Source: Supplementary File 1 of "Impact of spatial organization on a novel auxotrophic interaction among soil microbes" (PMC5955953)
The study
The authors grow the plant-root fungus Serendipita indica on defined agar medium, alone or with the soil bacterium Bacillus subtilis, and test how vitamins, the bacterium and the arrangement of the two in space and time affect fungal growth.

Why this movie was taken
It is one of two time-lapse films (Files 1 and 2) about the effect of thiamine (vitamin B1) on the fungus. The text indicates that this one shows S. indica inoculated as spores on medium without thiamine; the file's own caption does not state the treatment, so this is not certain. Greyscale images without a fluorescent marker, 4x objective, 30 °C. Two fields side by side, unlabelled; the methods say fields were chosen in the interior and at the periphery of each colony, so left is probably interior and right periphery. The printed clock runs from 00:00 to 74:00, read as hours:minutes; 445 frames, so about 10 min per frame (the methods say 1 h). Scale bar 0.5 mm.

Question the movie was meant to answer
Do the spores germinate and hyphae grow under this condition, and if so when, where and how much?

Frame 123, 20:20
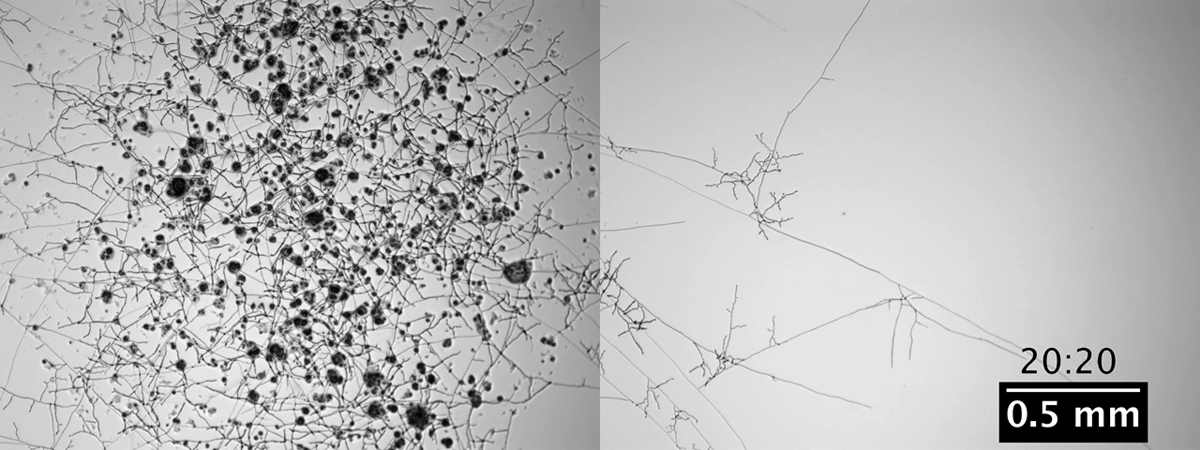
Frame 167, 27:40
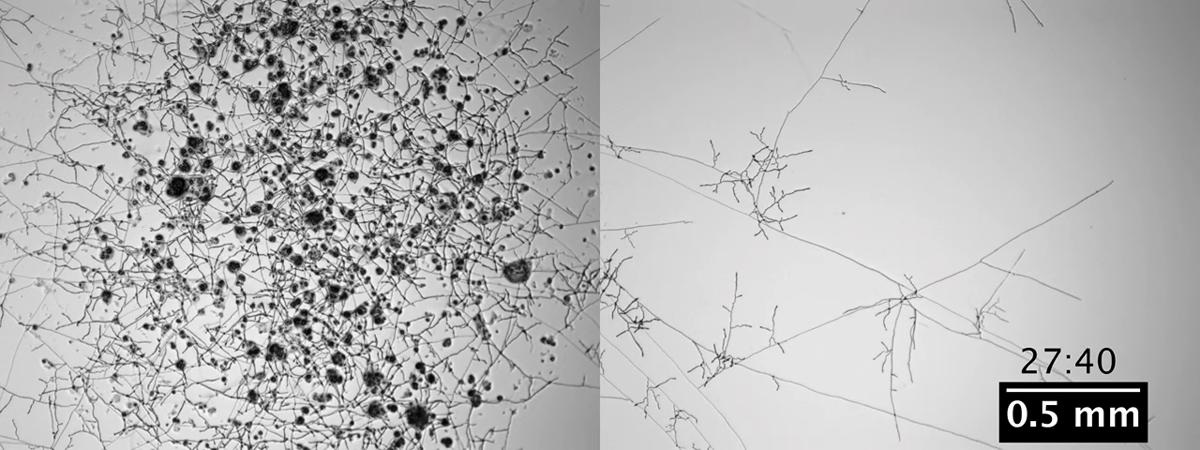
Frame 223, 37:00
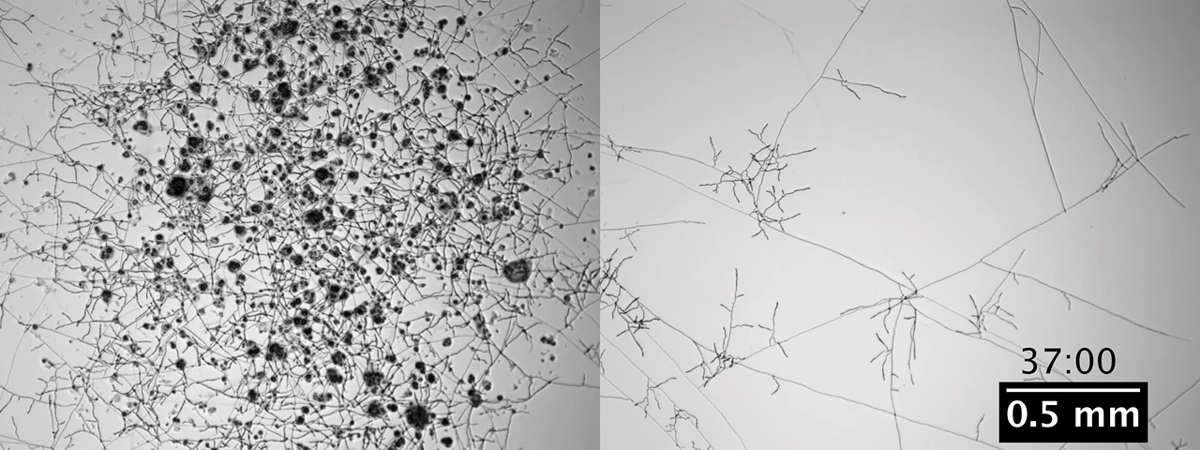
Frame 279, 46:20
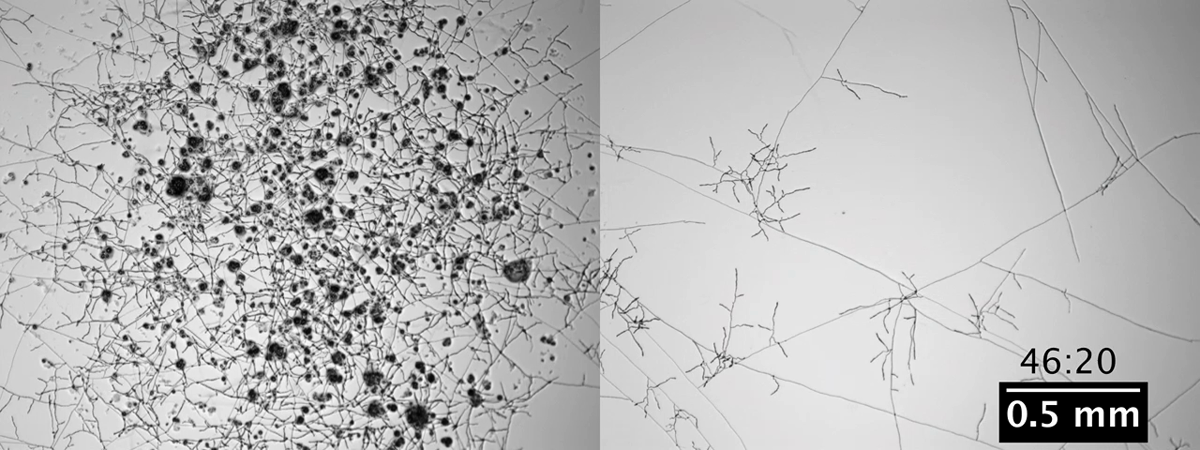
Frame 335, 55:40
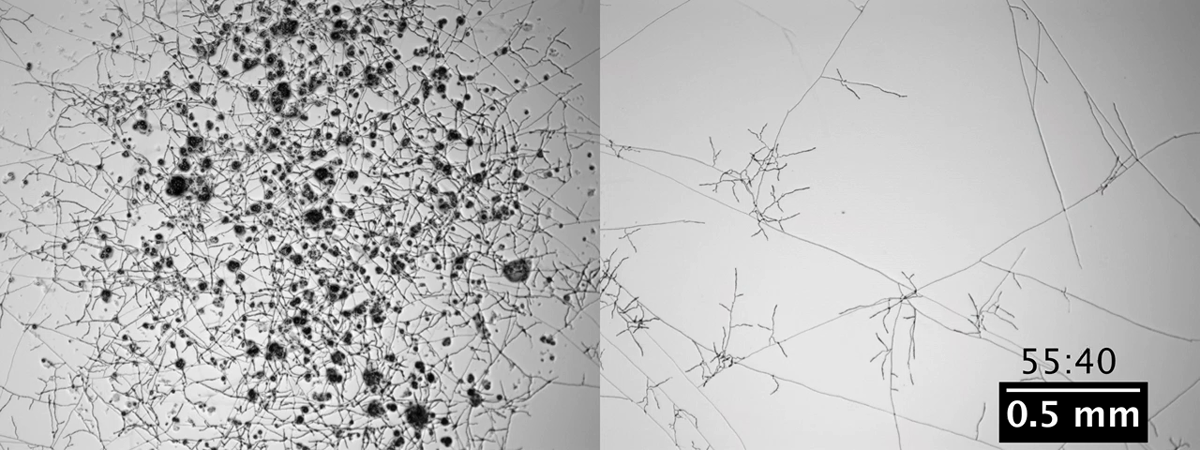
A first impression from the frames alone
A halted hyphal end pales, regains contrast, and only then produces a new tip. The frames show a stop by about 33:00, paling of the last 0.1 mm, darkening again by about 39:00-41:40, and a kinked new tip by 42:50. Paling is usually taken as emptying or death, but here it was reversible. Cytoplasm withdrawn and later returned is the likely reading (inference). If general, pale compartments at the end of the film cannot be scored as dead, and the wall tube would act as reusable conduit.

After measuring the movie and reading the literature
Faded fungal tip darkens again, then regrows
In a root fungus grown without vitamin B1, one stalled thread end faded, was darkened again by a front creeping in from behind, and some hours later sent out a new, kinked tip, so at least this faded end was not dead for good.

The full sequence was measured in one hyphal end. Four stalled ends in this field were seen to restart with a kink, and the other three did so without deep paling of the end. No film carries a marker for cytoplasm, septa or viability, so the cause of the fading is untested.

The movie shows Serendipita indica on medium without thiamine. In the peripheral field a long side branch grew at about 93 µm/h and stopped at about 33:00. Contrast of its last 0.1 mm fell from about 28 to 12 grey levels by frame 211, while the base of the branch stayed at 36-38. Drift was about 0.15 px or less. A neighbouring shoot declined slowly by about 15%, too little and with the wrong course to explain this. Likely codec keyframes make the timing of paling stepwise, and the pale state is confirmed at only one of them.

Contrast did not return everywhere at once. A dark front moved along the pale tube toward the tip at 34 µm/h, from about 33:20 to 39:20, and reached the end 2.5-3.5 h before a kinked tip came out. Nothing passed along the base beforehand, so re-occupation began at the inner edge of the pale zone.

The main rival is a second hypha alongside. At one place judged to be a follower, line darkness rises by 45%; near this end it only returned to about its original value (61-65 versus 59). Against my reading, part of the refilled stretch became up to 17% darker than before, with a stronger halo. A thin branch hugging the tube, or a changed water film, remains possible.

A second event (frames 124-170) cuts both ways. By eye, a middle stretch faded and darkened again and the old end restarted, while a side branch stayed pale; but the advancing dark front left as a separate hypha.

I infer temporary emptying and re-occupation of one tube (about 65%). Whether cytoplasm returned or a new hypha grew inside is open. A thiamine link is untested: File 2 is too crowded and Files 3 and 4 too coarse.

The source paper uses the film only for germination and limited growth. Reversible retraction with refilling and regrowth is described in arbuscular mycorrhizal fungi (PMC10964749). What is left as new is one unlabelled event in Serendipita with a front speed. It shows that one pale end was not permanently dead; how often this happens is unknown.

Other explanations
A. Intrahyphal hypha (sub-case of re-occupation), about 30%. For: sharp, nearly constant-speed front, exit with a kink. Against: 2.5-3.5 h pause at the end; front slower (34 µm/h) than U's emerged new tip (about 57 µm/h, from arrivals); no inner wall resolved.
B. A second hypha or thin new branch running alongside, about 20%. For: near (910,330) the dark front does leave as a separate hypha beside the old track; part of the refilled stretch overshoots its original darkness by up to 17%. Against: at a place judged to be a true follower (hyphae joining at (1032,110); one case) darkness rises from 72 to 105 (+45%), versus 59 to 61-65 near this end; nothing passes along the base. Line centre shifts by about 0.1-0.2 px in the branch, as in the follower, but most of it occurs at about frame 219 in all four stretches together, so it does not track the front.
C. Surface water film or tip depth, about 10%. No independent test; the stronger halo after the front is compatible with it.
D. Focus, illumination or drift, under 5%; the neighbour's slow 15% decline is too small and has the wrong course.
E. Codec artefact as the whole cause, under 3%; it does affect the timing of paling.

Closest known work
PMC10964749 (opened; Lab Chip 2024) is nearest: in arbuscular mycorrhizal fungi hyphae stop, retract cytoplasm and form septa; septa are breached, the emptied end refills and a new branch emerges shortly behind the tip; nine reversible events, with obstacles and in open space. SAME: stop, pale end, refill, new tip. DIFFERENT: Rhizophagus, treated as non-septate, in microchannels, septa seen, dyes identifying emptied hyphae; here a septate basidiomycete on thiamine-free agar without markers. LEFT AS NEW: one unlabelled event in Serendipita with a measured front speed.
PMC5567307 (opened): intrahyphal hyphae in a Cryphonectria mutant by electron microscopy; fixed and mutant.
PMC8236038 (opened): Penicillium hyphae stop, shrink, rehydrate and regrow after about 4 h; driven by humidity.
PMC3098242 (abstract only): Ustilago retraction septa leave empty sections behind; no refilling mentioned there.
PMC2695808 (abstract only): Schizophyllum septa close in response to environmental conditions.
No Serendipita case found in seven searches.

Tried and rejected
Upper-right shoot, its cluster and other branches did not fit the quoted times; the lower-right branch did. Control traces C1 and C3 in a check missed their hyphae and are not used; C1 was replaced by trace U. The first drift estimate appears dominated by fixed shading; a check replaces it and shows about 6 px settling before frame 181. The 'irreversible loss' map is confounded by that drift and discarded. Line-centre shift did not separate the rivals. Outer-shoot tip U: stall, front at 24 µm/h (frames 189-203), kinked tip at about 216-218, no deep paling. Not run: a contrast trace of the (910,330) event.

